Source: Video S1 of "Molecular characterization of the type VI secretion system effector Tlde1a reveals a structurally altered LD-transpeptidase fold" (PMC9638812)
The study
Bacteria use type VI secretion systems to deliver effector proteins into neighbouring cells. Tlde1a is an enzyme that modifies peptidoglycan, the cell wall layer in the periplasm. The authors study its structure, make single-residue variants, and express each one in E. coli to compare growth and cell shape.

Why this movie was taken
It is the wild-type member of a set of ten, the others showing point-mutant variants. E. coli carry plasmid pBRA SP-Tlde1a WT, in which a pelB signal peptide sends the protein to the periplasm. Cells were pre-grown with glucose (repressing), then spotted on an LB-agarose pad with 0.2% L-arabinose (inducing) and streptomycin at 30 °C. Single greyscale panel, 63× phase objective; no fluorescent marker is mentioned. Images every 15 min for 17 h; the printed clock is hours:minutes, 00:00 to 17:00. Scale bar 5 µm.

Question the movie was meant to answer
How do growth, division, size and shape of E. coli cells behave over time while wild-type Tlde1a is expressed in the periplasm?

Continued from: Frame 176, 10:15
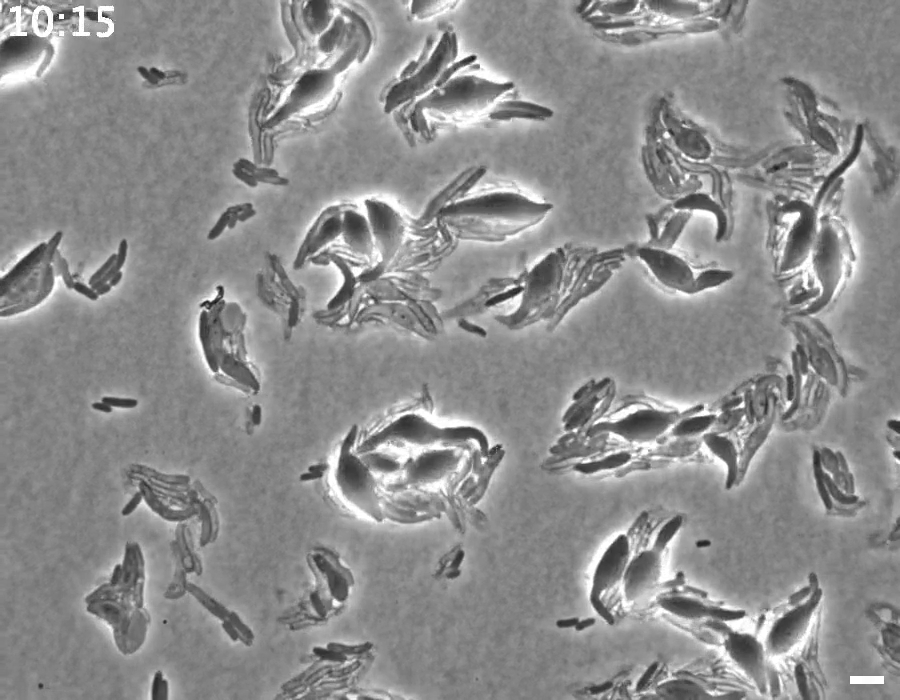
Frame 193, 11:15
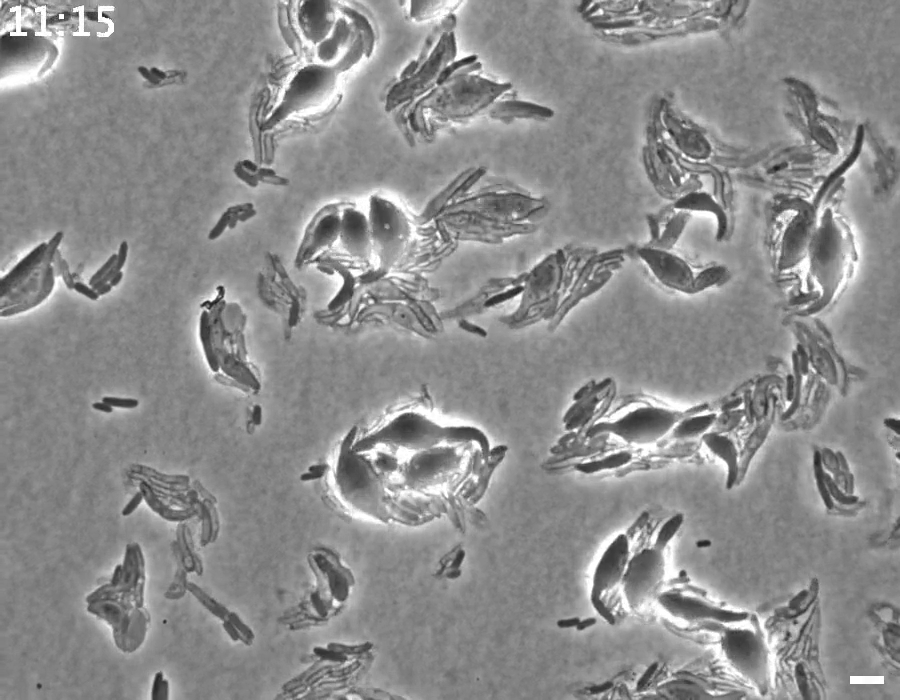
The remaining giants are still on the same course, slow stretching of the side wall and then loss of turgor, and the largest cells are now failing. The spindle in the group above and right of the central colony is dark at 10:30 but a pale, speckled ghost by 10:45. The rightmost thick cell of the lower-right colony follows by about 11:00. The long spindle on the central colony's right arm, which outlived its neighbour by about 1.75 hours, stays dark until 11:00, then is a mottled, creased outline by 11:15. The creases suggest an enlarged envelope going slack once contents escape; the specks are probably condensed cytoplasm. One of the paired spindles in the right-hand colony also begins to pale between 11:00 and 11:15.

Other survivors broaden, notably the rightmost dome-shaped cell in the central colony and the spindle in the upper-left colony. The dome-shaped cell has gained a small bright spot by 10:30 that persists, possibly a vacuole or envelope infolding. I see no new division.

Most non-growing cells are unchanged, but one in the upper-left small group abruptly becomes darker and rounder at one end by 11:15, a change whose cause is unclear.

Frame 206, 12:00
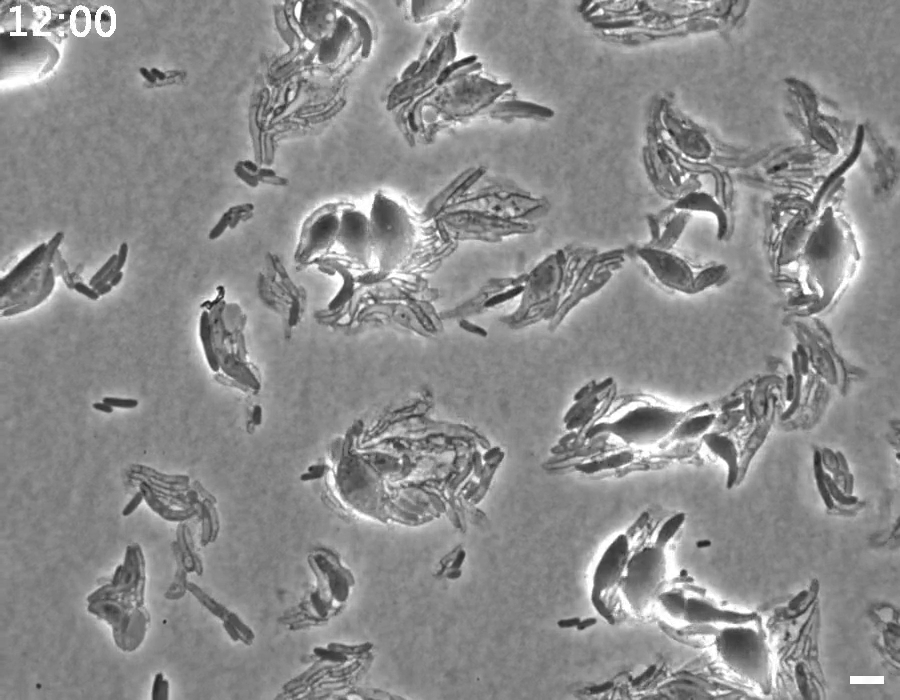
The remaining giants are bursting in close succession, and in the central lower colony neighbouring cells fail in turn. The left-edge spindle goes first, turning grey and speckled by 11:30. The long spindle across the top is dark at 11:30 but a thin, pale outline by 11:45. Over the same interval the cell beneath it broadens sharply into the freed space, then is itself a crumpled ghost by 12:00. This strengthens the confinement idea: the dying spindle had probably been bracing its neighbour, whose weakened side wall then stretched under turgor past its limit. Chance timing is still possible.

The large spindle of the upper-left colony lasts until 11:45 and is ghosted by 12:00. In the right-hand colony, the paired spindle that was already paling becomes a creased ghost as its partner widens. The ghost on the central colony's right arm loses its remaining grey contents by 11:30, so leakage can outlast the initial collapse.

A bright line now crosses one lower-right spindle, but whether it is a septum, fold or overlap is unclear. Most short non-growing cells remain intact, but a pale one in the lower of the two upper-left small groups shrivels to an outline by 11:30, so late losses among them continue.

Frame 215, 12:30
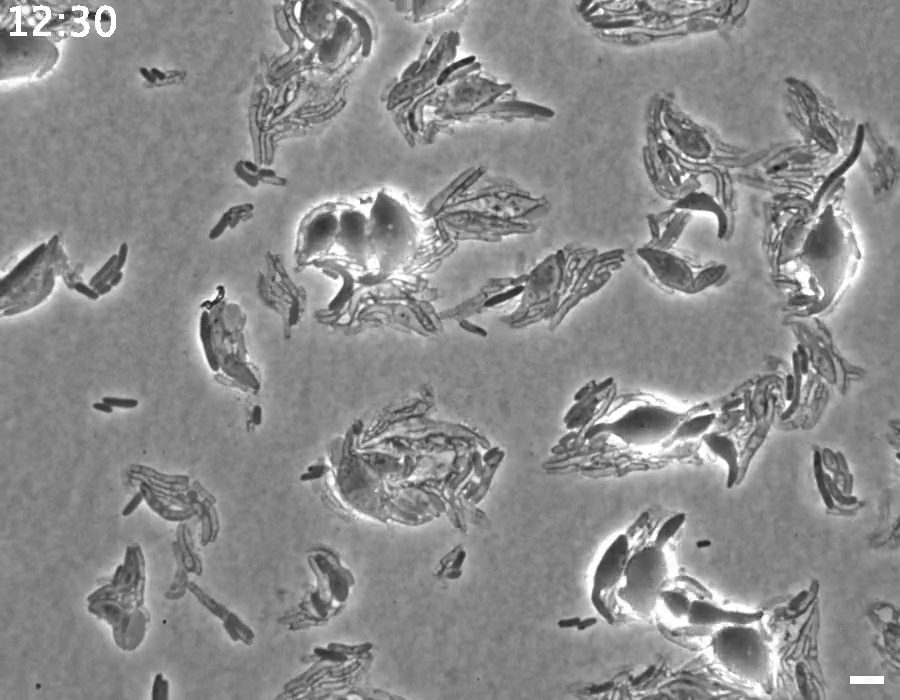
Lysis slows in this half hour. Most of the remaining giants hold their turgor, and only a few visible changes occur among them. In the right-centre colony, a dark, only slightly thickened rod along the lower edge loses its contents by 12:15 and becomes a pale outline, while the much wider spindle above it stays dark. Width alone therefore does not set the time of rupture; local wall defects probably matter too. In the central colony, the rightmost dome-shaped cell still broadens slightly, consistent with continued yielding of its side wall.

In the lower-right colony, the bright line I could not identify at 12:00 now separates two dark bodies more distinctly. This makes a simple surface fold less likely and may reflect a late, misshapen division, but two abutting cells drawing apart would look the same. A neighbouring ghost rod bends and shifts between 12:15 and 12:30, probably pushed passively by these bodies.

The short non-growing cells remain dark and unchanged.

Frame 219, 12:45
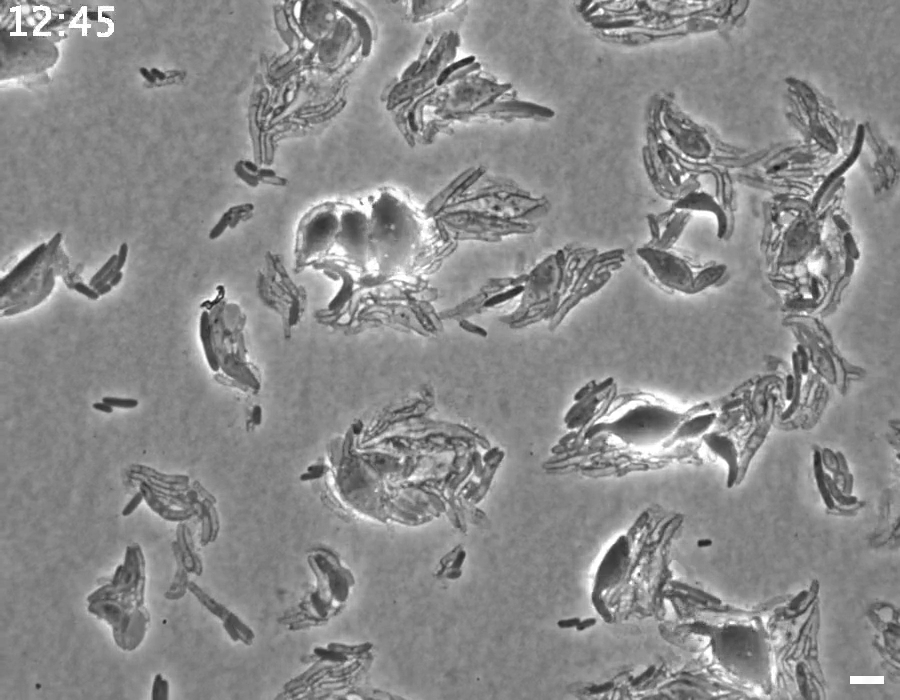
Lysis picks up again after the lull, in clusters. In the lower-right colony, the broadest giant, the tapering cell above it and the two bodies separated by the bright line all lose their dense contents within 15 minutes. The spindle on the left edge stays dark; the large cell below keeps its outline but loses about half of its bright border, so it may already be weakening. When one giant bursts, its neighbours probably lose their bracing and yield in turn, though the order is hidden within this interval and coincidence is possible. Because both bodies died alongside other cells, their joint loss does not show whether they shared a cytoplasm.

The giant in the far-right colony also collapses to a smaller, pale, speckled outline. Here and in the lower-right giant, the envelope crumples and the colony draws inward, unlike the ghosts of less swollen cells, which stayed broad. The walls of the largest cells were probably still stretched elastically and too flexible to stand without turgor.

The central colony's rightmost dome-shaped cell broadens and its top flattens, still unburst. The short non-growing cells remain unchanged.

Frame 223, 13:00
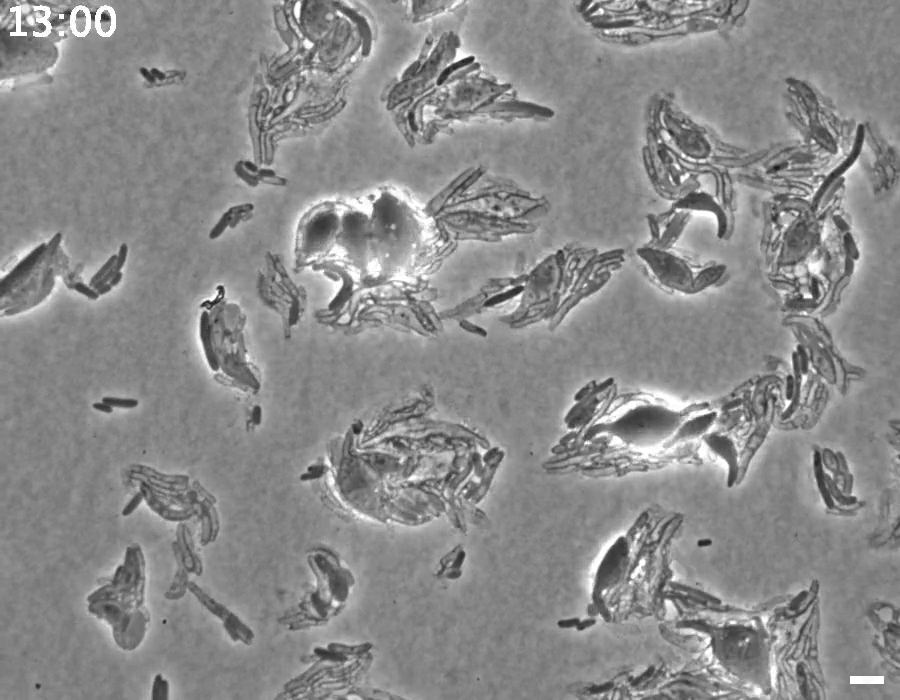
The remaining giants mostly keep their turgor, and no further cell turns into a clear ghost in this interval, so the cluster of deaths at 12:45 has not spread at once through the neighbouring cells. Losing bracing therefore does not doom a neighbour immediately; its own wall damage probably sets the delay.

On the lower-right colony's left-edge spindle, a small rounded grey body appears beside the narrow lower end while the cell stays dark. It is probably a membrane bleb pushed through a local wall gap, although displaced debris could look similar. If it is a bleb, damage is not confined to the swollen middle. The large cell below, whose bright border had already weakened, now shows bright specks and an uneven, greyer interior. It keeps its outline but has probably been breached, so this giant loses its contents over at least half an hour and not at once.

In the central colony, the boundary between the middle and right giants becomes less distinct, probably because they press together or overlap; fusion cannot be inferred. The short non-growing cells remain unchanged.

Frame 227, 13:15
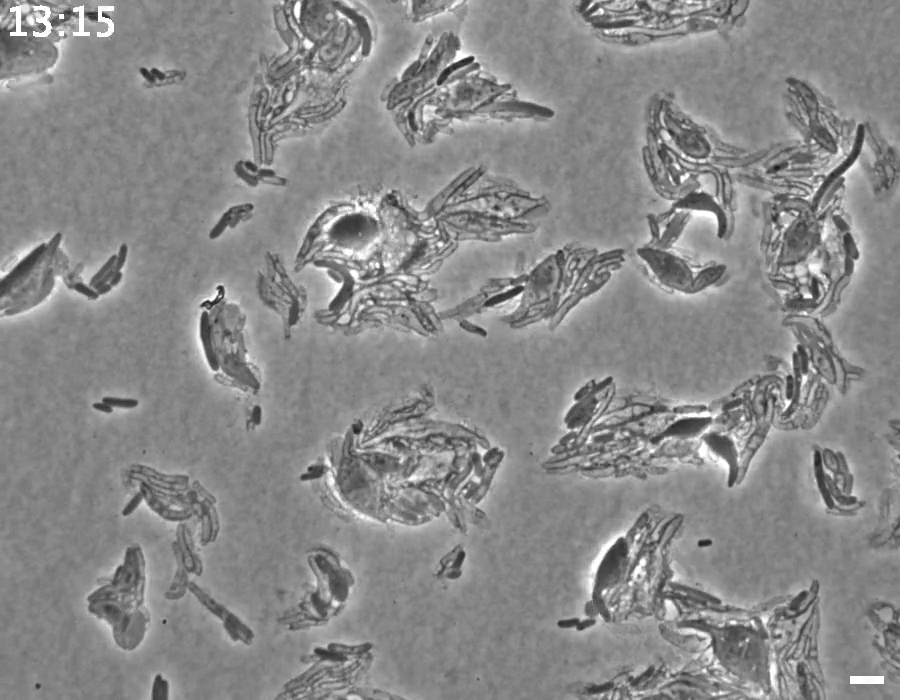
Three of the largest remaining giants are breached together, two in the central colony and one in the right-centre colony. In the central colony, the dome-shaped giant collapses into a pale, granular remnant with a dark streak, and only one of its two dark neighbours remains, as a smooth oval. That survivor lies nearer the middle than the former left giant, so it may be that cell moving into freed space or the middle cell rounding up. The two losses do not show that the giants had fused.

In the right-centre colony, the broad spindle is now a flattened mesh of outlines, while the dark cell beside its tip lengthens toward the vacated space. It probably stretches as its bracing goes, though relaxation after compression could also reshape it this quickly. The pulled-in outlines again suggest that turgor was holding these overstretched walls open.

The lower-right spindle stays dark, and the short non-growing cells look unchanged.

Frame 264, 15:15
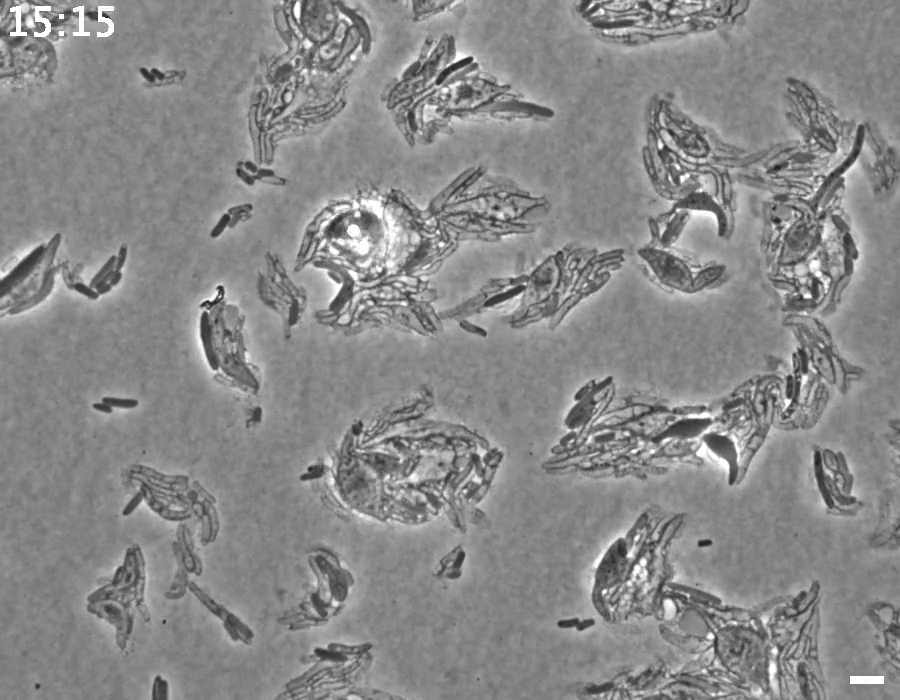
The last large survivors are giving way, and the central colony's giant now behaves more like a spheroplast than a rod. It stays dark and oval until about 14:15, then swells, rounds and turns evenly grey by 14:30, as expected if its sacculus no longer dictates shape and water dilutes its cytoplasm. By 14:45 it holds about ten bright, round bodies, probably fluid-filled vacuoles or infolded envelope, and at 15:00 two of them are large. By 15:15 fewer bright bodies remain beneath a dark cap of cytoplasm, so collapse takes longer here than the abrupt paling of rods.

Elsewhere, the smooth giant at the upper-left corner wrinkles from 13:45 and is granular by 14:15. The lower-right colony's left-edge spindle loses its small rounded body by 13:30, then greys and turns granular by about 14:15, as if that bleb had burst and the cell leaked. Further along the same colony, a larger smooth grey body appears among the ghosts by 14:30, probably membrane-bound contents pushed out of a collapsing cell. The lower-left group loses its rounded grey body within one interval, by 15:00; its abrupt disappearance fits a fragile, membrane-bound bulge.

The two dark cells in the right-centre colony and most short non-growing cells persist. I see no new division or regrowth.

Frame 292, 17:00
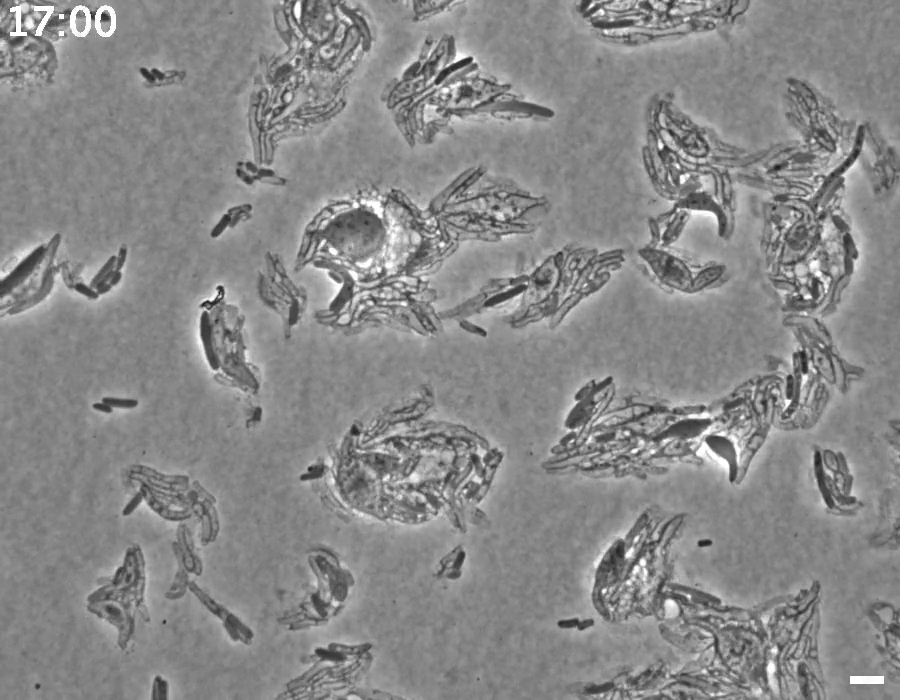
The central colony's giant finishes breaking down, while almost everything else is static. I called its 15:15 state near final collapse, but it changes for well over an hour more. Its bright bodies disappear piecemeal, with one bright spot left by 16:15 and none by 17:00, while the dark cap spreads into a rounded, grey, speckled body with a weaker halo. The inclusions were therefore probably fluid-filled compartments that emptied or burst. The specks resemble the condensed cytoplasm in earlier ghosts, so this is more likely a flattening remnant than a recovering cell.

In the lower-right colony, the large rounded grey body, present since 14:30, loses its distinct outline between 16:15 and 16:30, probably as its remaining envelope gives way.

The two dark cells in the right-centre colony and most short non-growing cells stay intact, without regrowth. Over 17 hours, wild-type Tlde1a expression was followed by a few divisions, then division loss, swelling and lysis of most growing lineages. Cells carrying the C131A variant, filmed the same way, fill their field with short rods by 17:00, so the damage depends on this presumed catalytic cysteine. How much of each protein the cells make is not shown, so enzymatic activity remains a strong inference.

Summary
E. coli stays rod-shaped because its peptidoglycan mesh resists turgor while new strands are cross-linked into the side wall and septum. Tlde1a is known to trim or modify tetrapeptide stems of this mesh, so harm should build up as a growing wall is renewed. Until about 02:30, most lineages elongate and divide into microcolonies. Growth slows by about 03:00, and the first cells lyse by 03:15. Survivors then lengthen with few constrictions (05:00), thicken (06:15) and become spindle- or lemon-shaped, with broad middles and narrow tips, reaching 3–4 µm across against 1.3 µm at the start (07:15–09:15). Side-wall yielding and failed septation probably combine here. Lysis is staggered: cells lose their dense contents, usually within one 15-minute interval, and leave envelope ghosts; a few cells grey more slowly or push out smooth, rounded bodies. The giants burst mainly from 08:30 to 13:15, and the largest collapse into crumpled remnants. One rounds up, swells and fills with bright bodies before breaking down from 14:15 to 17:00. Many short cells that grew little, and a few larger ones, remain dark.

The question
Growth and division start almost normally, then division largely stops while many cells elongate, widen two- to threefold or more, lose rod shape and lyse. The frames at 00:00, 05:00, 09:15, 12:45 and 17:00 show this course; no regrowth follows. One possible late division, at 12:00–12:30, stays unresolved. The movie answers the descriptive question clearly for the growing lineages. It answers only partly overall: crowding hides individual divisions, expression is not measured, and some cells barely respond. In the companion movie of the C131A variant, colonies keep growing where these slow down, and fill the field with short rods by 17:00. Arabinose, streptomycin and pad conditions alone therefore do not explain the damage, which depends on this presumed catalytic cysteine. Comparing protein levels, and an uninduced control, would still be needed to exclude a difference in expression.

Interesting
1. Many short, barely growing cells stay dark for 17 hours (compare 05:00 and 17:00), though some lyse late (one between 09:45 and 10:00, another by 11:30). Static cells are at least as common with C131A, so Tlde1a activity probably does not cause the arrest. Inactive walls may escape damage, or these cells may lack plasmid or enzyme. The pattern is clear, the cause uncertain, and intact does not mean viable. Test with a fluorescent expression reporter, a viability dye, and washout onto glucose.

2. Giants swell in the middle while their tips stay narrow (09:15). Inert polar wall may resist the enzyme's effects, or blocked division sites may weaken midcell. I am confident of the shape, moderately of the wall explanation. Test with pulsed fluorescent D-amino acids, FtsZ and MreB imaging, and muropeptide analysis.

3. Some cells expand or burst just after a neighbour lyses (06:30–06:45, 11:30–12:00), although at 13:00 the deaths do not spread. Neighbours may brace weakened walls. Confidence is low to moderate, since timing could coincide. Test by ablating neighbours with a laser, comparing isolated cells with cells in microchannels, and imaging faster.

